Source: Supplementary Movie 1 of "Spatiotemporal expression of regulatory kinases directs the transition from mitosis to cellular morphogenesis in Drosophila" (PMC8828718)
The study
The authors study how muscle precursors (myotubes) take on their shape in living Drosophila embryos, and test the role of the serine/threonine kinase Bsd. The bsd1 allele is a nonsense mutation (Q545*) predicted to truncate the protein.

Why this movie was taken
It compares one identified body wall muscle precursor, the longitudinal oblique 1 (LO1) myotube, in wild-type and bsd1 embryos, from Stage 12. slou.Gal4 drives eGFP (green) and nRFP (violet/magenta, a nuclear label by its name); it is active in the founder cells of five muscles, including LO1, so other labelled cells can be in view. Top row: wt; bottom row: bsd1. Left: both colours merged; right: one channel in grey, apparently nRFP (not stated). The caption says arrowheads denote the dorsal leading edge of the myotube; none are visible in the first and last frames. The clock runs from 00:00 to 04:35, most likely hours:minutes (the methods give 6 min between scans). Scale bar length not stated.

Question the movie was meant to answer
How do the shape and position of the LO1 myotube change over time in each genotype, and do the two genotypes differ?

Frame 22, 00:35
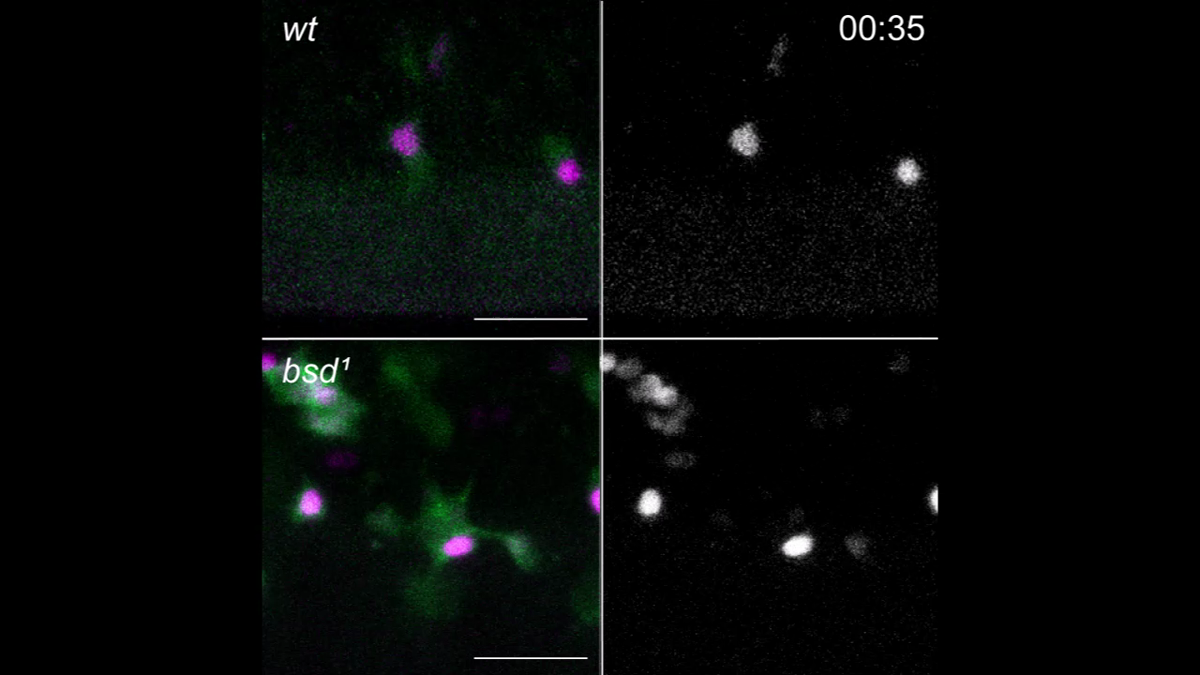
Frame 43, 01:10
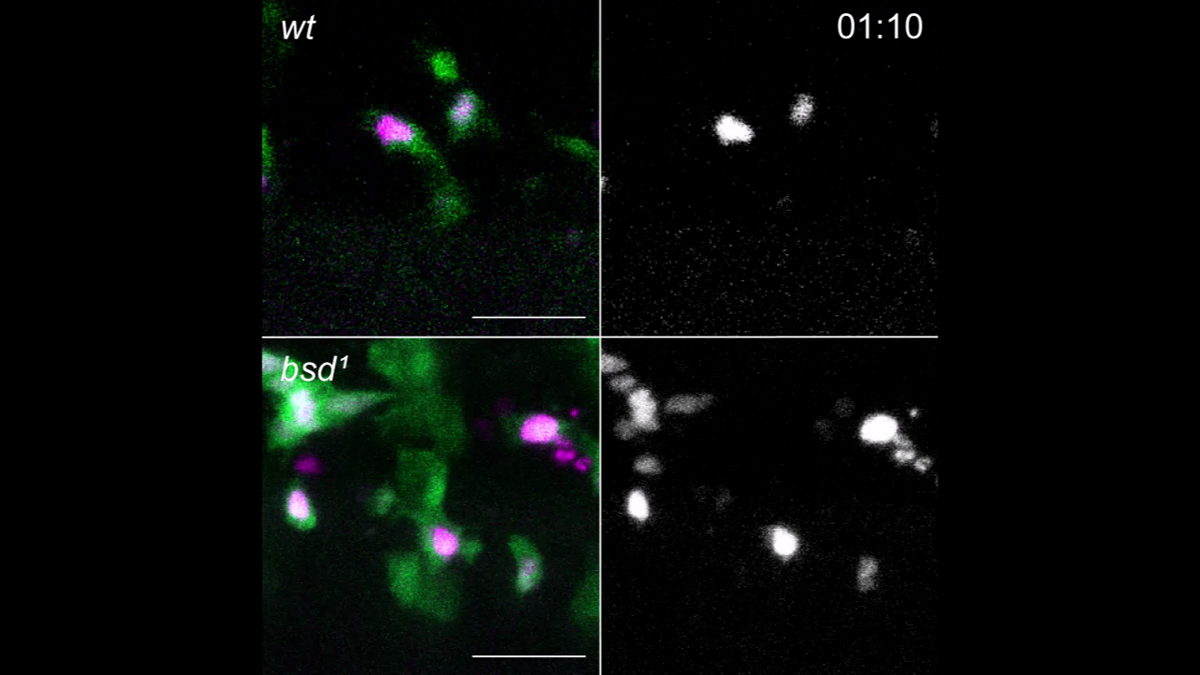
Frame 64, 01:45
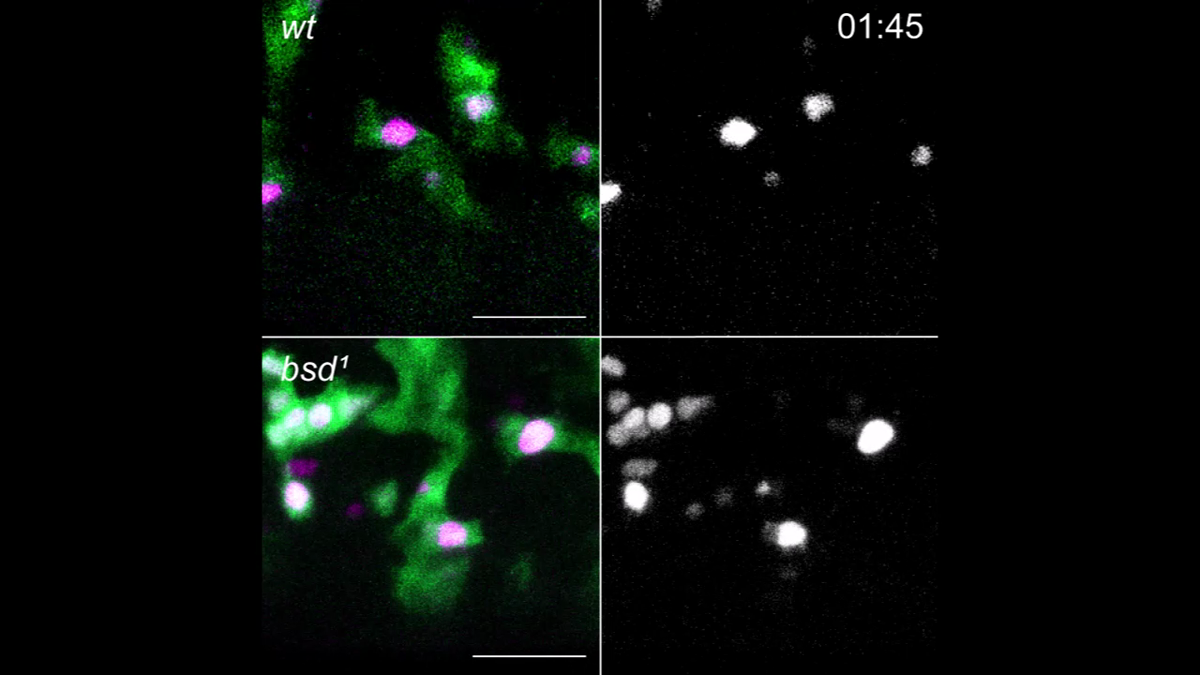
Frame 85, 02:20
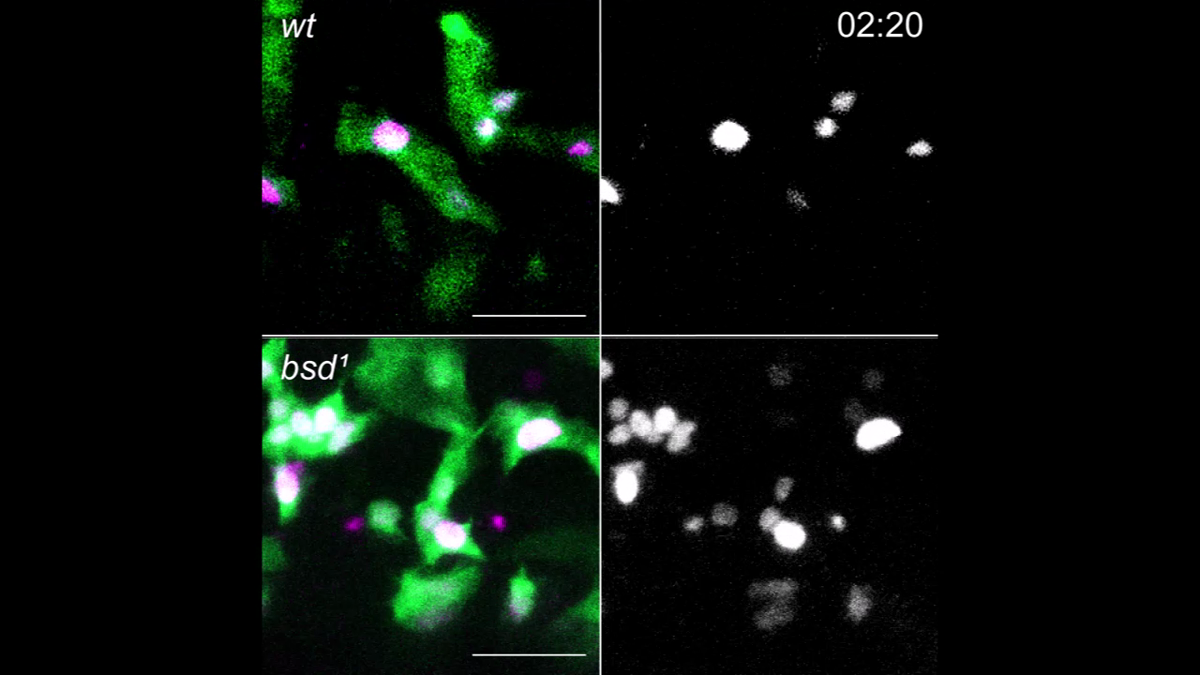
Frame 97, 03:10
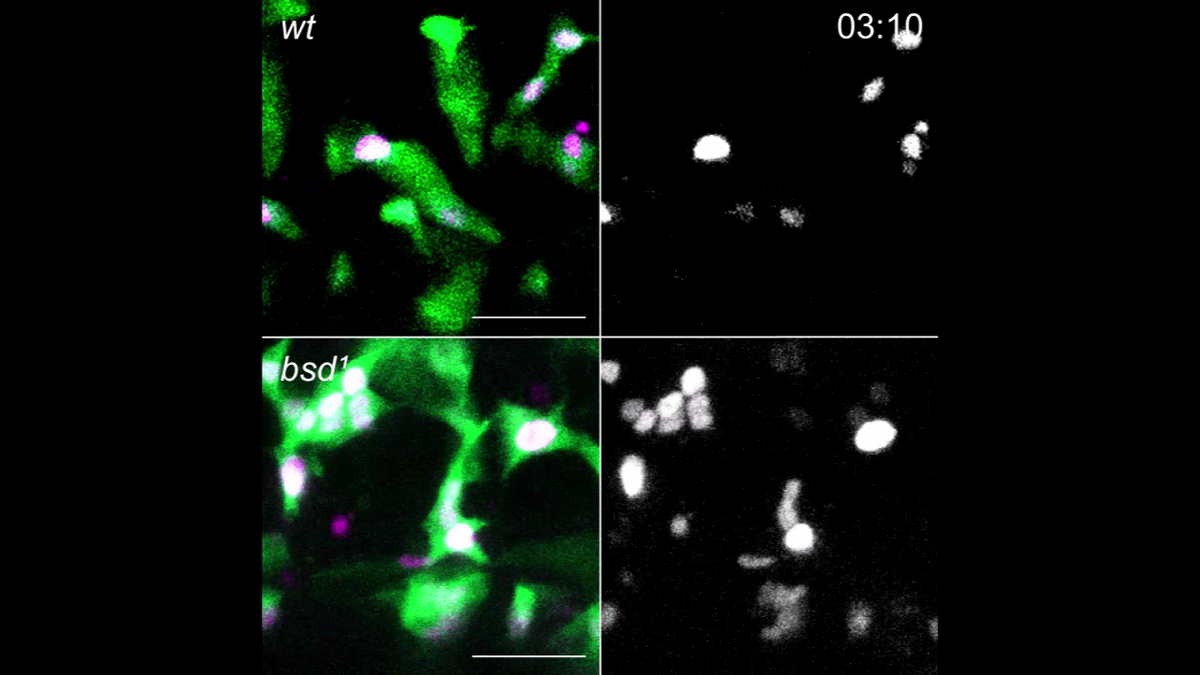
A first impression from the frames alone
The order of nuclei along the myotube is reversed in bsd1: founder nucleus ventral and weak nuclei dorsal, the opposite of wild type. Seen: in wild type the founder nucleus stays at the broad, probably dorsal-anterior end while the first visible process grows ventrally, and the weak nuclei appear on that ventral side. In bsd1 the first broad process grows dorsally from 00:10, the founder nucleus stays at the ventral base of the strand, and the weak nuclei appear dorsal to it from about 01:20. The notes describe spreading versus clustering but not this flip. Other work says the LO1 founder nucleus follows the dorsal leading edge. Inference: without Bsd the nucleus may fail to couple to the dorsal edge, so the process leaves it behind. The nuclear stack could then be a result of a misplaced founder nucleus and not a separate defect. Caveats: one LO1 per genotype, similar mounting is assumed, early wild-type eGFP is faint, and another labelled wild-type cell shows the mutant-like arrangement.

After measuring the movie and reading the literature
Reversed nucleus order is not specific to mutant
In one mutant fly muscle cell the original nucleus sits at the bottom of its first outgrowth and in one normal cell it sits near the top, but a neighbouring normal cell shows the mutant-like layout and a neighbouring mutant cell shows the normal-like one, so a genotype-specific reversal is not shown.

The claim needs founder position and nuclear order in many LO1 cells per genotype. That could not be done. The small version possible here, reading the neighbours in the same movie, came out against it.

A muscle founder cell sends processes toward tendon cells while fusing with small myoblasts that add nuclei. In the featured wild-type LO1 the founder nucleus lies 0.17-0.37 of the way from the dorsal-anterior tip between 01:25 and 03:30; in the featured bsd1 LO1 it lies at 0.68-0.78 (approximate because the mutant cell touches others). Weak nuclei first appear ventral in wild type and dorsal in bsd1. So the description holds for one cell against one cell.

It does not hold as a genotype difference. The wild-type neighbour on the right sends a process dorsal-anteriorly from a nucleus at its base: eGFP is 22-54 units on that side and 1-18 on the other in frames 19-28. The bsd1 neighbour on the right does the reverse, with its nucleus at the upper end of a long process running right and down; the bsd1 neighbour on the left has processes both ways. Thus 1 of 2 early-readable wild-type cells and 1 of 3 bsd1 cells show the supposed mutant layout. That the neighbours are LO1 is inferred. The featured wild-type cell also has a dorsal stub when eGFP first becomes clear, and by 04:35 weak nuclei lie on both sides of its founder.

The bsd1 strand is also not clean. A dim labelled cell meets its tip around frames 37-46 and the border disappears; a review reports that founder myotubes fuse without Bsd, though fusion is not shown here. One nuclear spot that joins the stack lacked eGFP beforehand.

No other movie labels LO1 nuclei. In Movie 4 the one bsd1 cell does not repeat the layout. The paper reports misoriented bsd1 LO1 cells with unstable microtubule arrays, but gamma-tubulin foci are unchanged in mononucleate cells, which weakens an early microtubule explanation. Founder position was not found in the text, Figs 1 and 6 or Supplementary Figs 1 and 6. The review says the wild-type nucleus follows the leading edge.

My reading, about 75%: variation between cells in which process is seen first, on top of known misorientation. Against it, the bsd1 nucleus stayed basal for about three hours, while the wild-type neighbour left the field early, and the late wild-type left neighbour agrees with the featured one. A persistent failure to follow keeps about 10%; its cause, and any link to the nuclear stack, are untested.

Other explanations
1. Nucleus left behind because it is uncoupled from the dorsal edge in bsd1 (about 10%). For: persistently basal in 1 cell; fewer internal gamma-tubulin foci in multinucleate bsd1 myotubes. Against: gamma-tubulin foci not different in mononucleate cells, the stage when the arrangement arises (Supplementary Fig. 6f); 2 of 3 bsd1 cells do not show it; 1 wt cell does; Movie 4 does not repeat it; coupling never measured.
2. Dorsal strand partly another labelled myotube (about 10% as main cause, more as contributor). For: a dim labelled cell from above meets the cap at frames 37-46 and the border is lost by frame 52; founder myotubes are reported to fuse with each other without Bsd. Against: dorsal cap precedes contact; fusion is not shown here.
3. Staging, depth or projection (about 5%). For: wt eGFP near background until about frame 25; a dim cell lies under the bsd1 LO1. Against: difference persists after wt is bright.
4. Nuclear stack caused by a misplaced founder: untested, and one stacked spot may be foreign.

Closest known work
Nearest: PMC8828718, opened (passages, Figs 1, 6, Supplementary Figs 1, 6): same movie; misguided LO1 and disordered microtubules, no nuclear order found. PMC11417883, opened (passages, its Figure 2A not viewable): a single myonucleus follows the dorsal leading edge in wt LO1, second nucleus by fusion at 150 min; founder myotubes fuse without Bsd, citing Yang & Johnson 2023, not found and not opened. PMC4270490, opening only: microtubule-motor myonuclear positioning, different gene and stage. Left as new: only that 1 bsd1 cell kept its founder nucleus at the ventral base for about 3 h.

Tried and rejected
Early wt masks (frames 19-25) fill with background haze; wt frames 43-49 truncated at the neck; bsd1 fractions after about frame 121 unreliable because stacked nuclei saturate and the mask is clipped. Whole-cell fraction for the wt right neighbour gave 0.48-0.85, mostly edge-touching, so replaced by two-sided intensity; its low values do not by themselves show a basal nucleus. bsd1 neighbours' weak nRFP spots lack clear eGFP, so order was not scored. wt left neighbour mostly outside the frame. Clock jump 02:25-03:00: image change similar to neighbours, probably labelling; durations across it are uncertain by about 30 min. Movie 4 has no nuclear marker.

